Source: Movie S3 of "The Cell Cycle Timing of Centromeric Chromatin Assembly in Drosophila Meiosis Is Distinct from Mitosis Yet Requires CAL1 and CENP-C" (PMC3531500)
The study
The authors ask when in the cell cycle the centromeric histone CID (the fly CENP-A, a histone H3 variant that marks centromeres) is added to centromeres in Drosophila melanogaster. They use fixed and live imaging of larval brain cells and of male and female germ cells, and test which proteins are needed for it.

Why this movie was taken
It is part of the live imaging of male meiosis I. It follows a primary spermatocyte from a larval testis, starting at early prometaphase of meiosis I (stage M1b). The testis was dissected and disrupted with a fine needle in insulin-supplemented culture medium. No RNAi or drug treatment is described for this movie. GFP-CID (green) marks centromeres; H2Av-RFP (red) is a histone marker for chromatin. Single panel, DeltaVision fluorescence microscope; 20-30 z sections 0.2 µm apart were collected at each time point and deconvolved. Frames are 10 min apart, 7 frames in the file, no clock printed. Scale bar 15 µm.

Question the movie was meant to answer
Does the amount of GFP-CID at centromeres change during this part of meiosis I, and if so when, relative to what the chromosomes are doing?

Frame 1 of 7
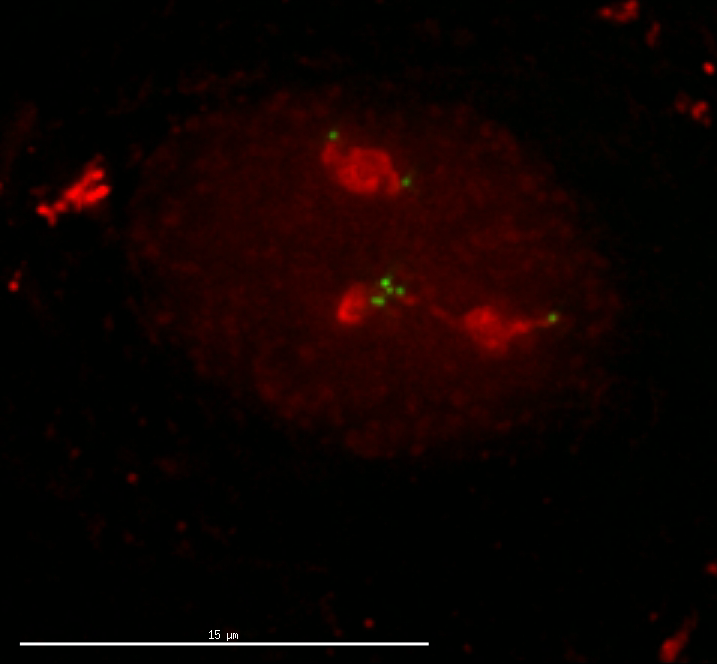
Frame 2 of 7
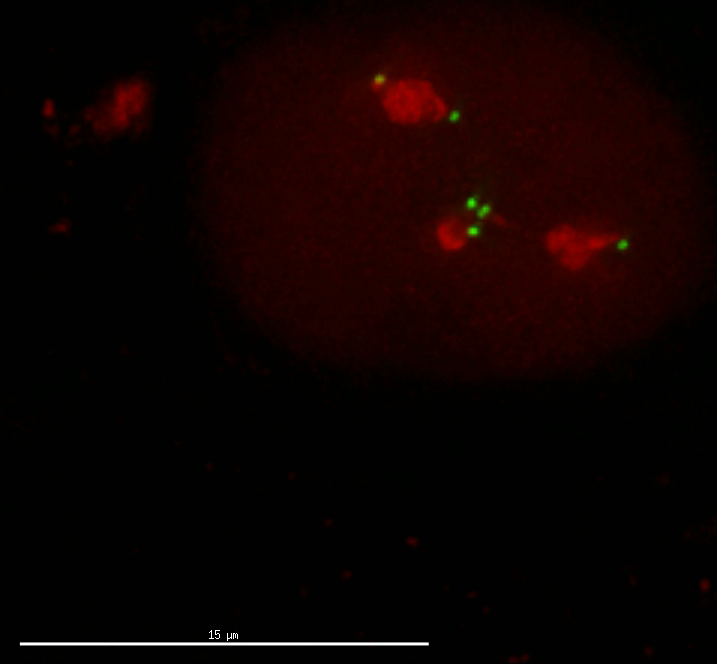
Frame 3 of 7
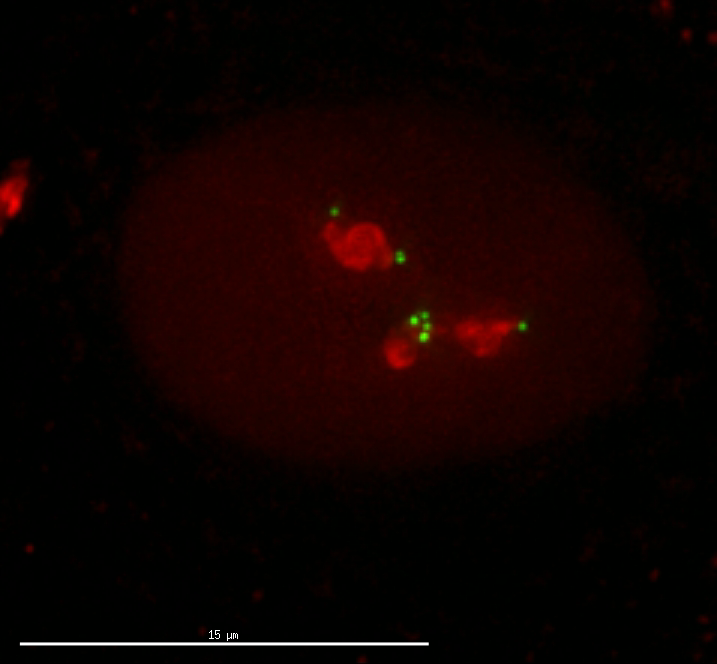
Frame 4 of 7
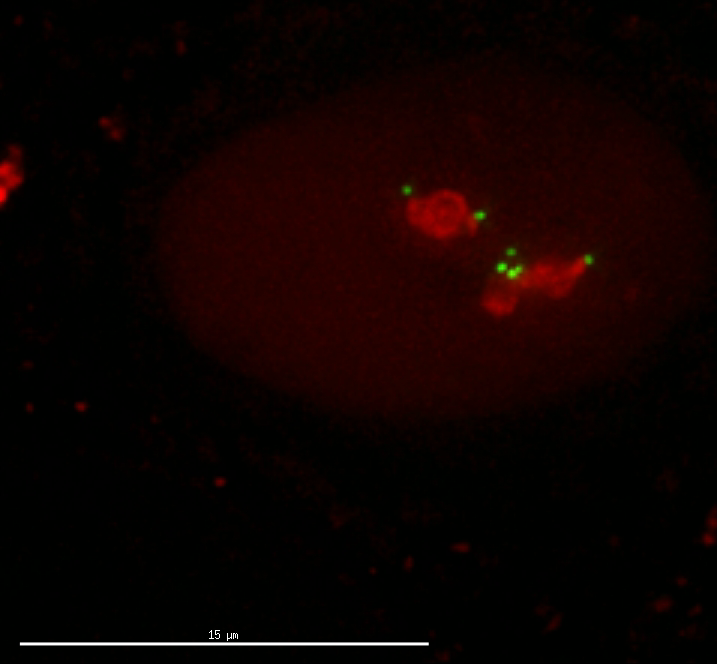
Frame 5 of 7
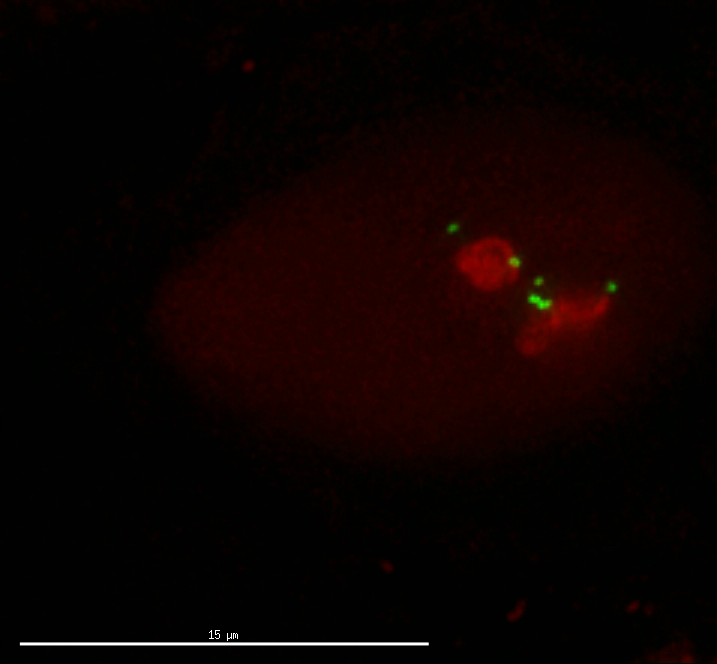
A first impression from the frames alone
The gathering looks centromere-led: the first bivalent's inner centromere closes steadily on the cluster. Seen: by my approximate contact-sheet measurement, the gap from the first bivalent's inner CID focus to the nearest cluster focus falls at every step, about 3.8, 3.3, 2.3, 1.7 and 1.1 µm over frames 1-5, and is under 1 µm in frame 6. The centromere faces the cluster throughout. Over frames 1-5 the diffuse H2Av-RFP pool is still held in the nucleus. Known: bivalent centring is usually described after envelope breakdown, with spindle assembly. Inference: centromeres or pericentric heterochromatin may be drawn together, by heterochromatin cohesion, an unseen tether or forces transmitted through the envelope. The alternative is that all masses drift to a common place and this centromere happens to lie on the near side. Only projected positions in one cell are available.

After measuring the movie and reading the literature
Paired chromosomes gather; no sign centromeres lead
In the one dividing fly sperm-precursor cell filmed, the paired chromosomes move together over about 50 minutes, and the centromere nearest the meeting point closes in at about the same rate as the chromosome body behind it, so the film gives no sign that centromeres lead.

First, what could not be tested: there is one cell, one measurable bivalent, no depth, and no tubulin, envelope or drug condition. Cause is therefore untested.

In fly spermatocytes entering meiosis I, three large chromatin masses lie apart in a big nucleus and later form one compact plate. The first reader saw the inner centromere of bivalent A close on a group of centromeres beside the smallest mass, B, and proposed that centromeres lead.

The closing is real: 3.78, 3.25, 2.27, 1.76, 1.11 and 0.70 µm in frames 1-6, with the focus uncertain in frame 6. Facing throughout is not: A's axis is 47 degrees off in frame 1, as chance would give, and improves to 4 degrees. That improvement is the best evidence for the reader's view.

Leadership is not supported. Over frames 1-5 the inner focus approaches the cluster at 0.64±0.06 µm per 10 min and A's chromatin at 0.60±0.13. Across eight centroid definitions the focus is faster by at most 0.10, and once frame 1 is left out the chromatin is faster in all eight. The outer focus approaches too. After frame 2 the inner focus draws nearer its chromatin instead of stretching ahead, though tilt may contribute. Only the first step, with a visibly different first image, favours the centromere. No H2Av thread joins A to the cluster, while the same measure detects the cluster-C thread in frames 1 and 3. A stiff bivalent towed by an unlabelled thread remains possible.

What is seen is a collective gathering: all distances among A, B and C fall from frame 2 on, and A and the cluster shift toward C. Pure rotation cannot explain frame 6, but frame 5 alone does not exclude it.

The source paper says bivalents congress about 40 min after the CID event in this movie, but plots no path; Fig 2F stops at 10 min. PMC5957430, the nearest work, showed in 3D a spindle-driven, kinetochore-independent concentration of bivalents that colcemid abolishes. That fits bodies moving as fast as centromeres.

What remains as new is timing in one cell. In that study the starting arrangement is largely kept until minutes after the diffuse nuclear H2Av is lost. Here the haze is flat through frame 4 although gathering is well under way. Slow haze loss in culture could give the same picture, and chromatin dims in frames 5-6 as well. Movie S4 starts too late to check. 3D imaging with tubulin and nuclear-pore markers, with and without colcemid, would decide.

Verdict: gap confirmed, constant facing not, centromere leadership not supported.

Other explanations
1. Centromere-led or heterochromatin-tether pulling of A (first reader). For: alignment 47 to 4 degrees; frame 1-2 step; inner focus -0.69 against chromatin -0.59 to -0.67 over frames 1-5, a difference within the fit error. Against: no lead in frames 2-5, no progressive stretching, no visible thread, chance orientation at the start. A stiff bivalent towed by a thread without H2Av is not excluded. About 10%.
2. Condensation retracting a stretched bivalent C. For: thread between C and the cluster, also visible in Fig 2F at 0 and 10 min; C's outer focus to cluster 6.17 to 2.70 µm. That C's partner centromere lies in the cluster is an inference from the focus count (2 on A, 1 on C, 3-4 resolved in the cluster). Explains C and the cluster closing, not A's approach; contributory.
3. Projection or rotation. Pure rigid rotation is excluded by frame 6 (major spread 0.92 µm, below the frame 1 minor spread of 1.54) but not by frame 5 alone (1.59). A's CID-CID distance falls 3.18 to 1.30 µm, so tilt or compaction affects the late steps. Main cause about 5%.
4. Forces from asters outside the envelope, or deformation of the nucleus: the outline tapers in frames 5-6 and centrosomes are in place about 30 min before breakdown (PMC317275). Untested; a variant of the best explanation. About 10% as a distinct cause.
5. Stage drift cancels in relative distances.

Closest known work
Nearest: PMC5957430 (opened, passages). Drosophila spermatocytes with His2Av-mRFP and CID/kinetochore tracking in 3D. Bivalents start widely spaced near the envelope and are concentrated centrally by spindle assembly, without kinetochore function (Spc105 depletion) but not in colcemid; homologous centromere distance falls with condensation. Same: bivalents gather as bodies. Differs, and all that is left as new: there the kinetochore constellation is largely kept until about 5 min after haze loss; in this 1 cell distances fall before haze loss.
PMC317275 (opened, passages): centrosomes opposite each other about 30 min before breakdown; congression on anastral spindles. No gathering before breakdown in the passages read.
PMC9359577 (opened, passages): partial condensation and release of chromosomes from the envelope in S6, which could permit early movement; homologous centromeres 3-4 µm apart at NEBD (A here 2.6-3.2 µm in frames 1-5).
PMC8559962 (opened, passages): three masses XY4, 2 and 3; centromere de-clustering to eight dots around NEBD I.
PMC6538143 (opened, passages): condensation around NEBD, then rapid prometaphase jumps.
PMC2615114 (search result only): heterochromatic threads between achiasmate homologs in oocytes.

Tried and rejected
Centromere leading by rate: no support, although frame 1-2 favours it. Progressive stretching of the inner focus ahead of its chromatin: not seen after frame 2. Facing throughout: fails in frame 1. H2Av thread from A to the cluster: not seen; positive control works in frames 1 and 3, weakly in 2. Pure rigid rotation: excluded only by frame 6. Haze loss before the approach: rejected, flat to frame 4. Result depending on centroid definition or on the outlying cluster focus: rejected. Green saturation: none. Repeated or spliced frames: no sign by eye. Caveats: frame 1 has a grainier nucleus and a smaller outline than frame 2; the nucleus touches or nears the edge in frames 2 and 4-6; chromatin dims in frames 4-6.

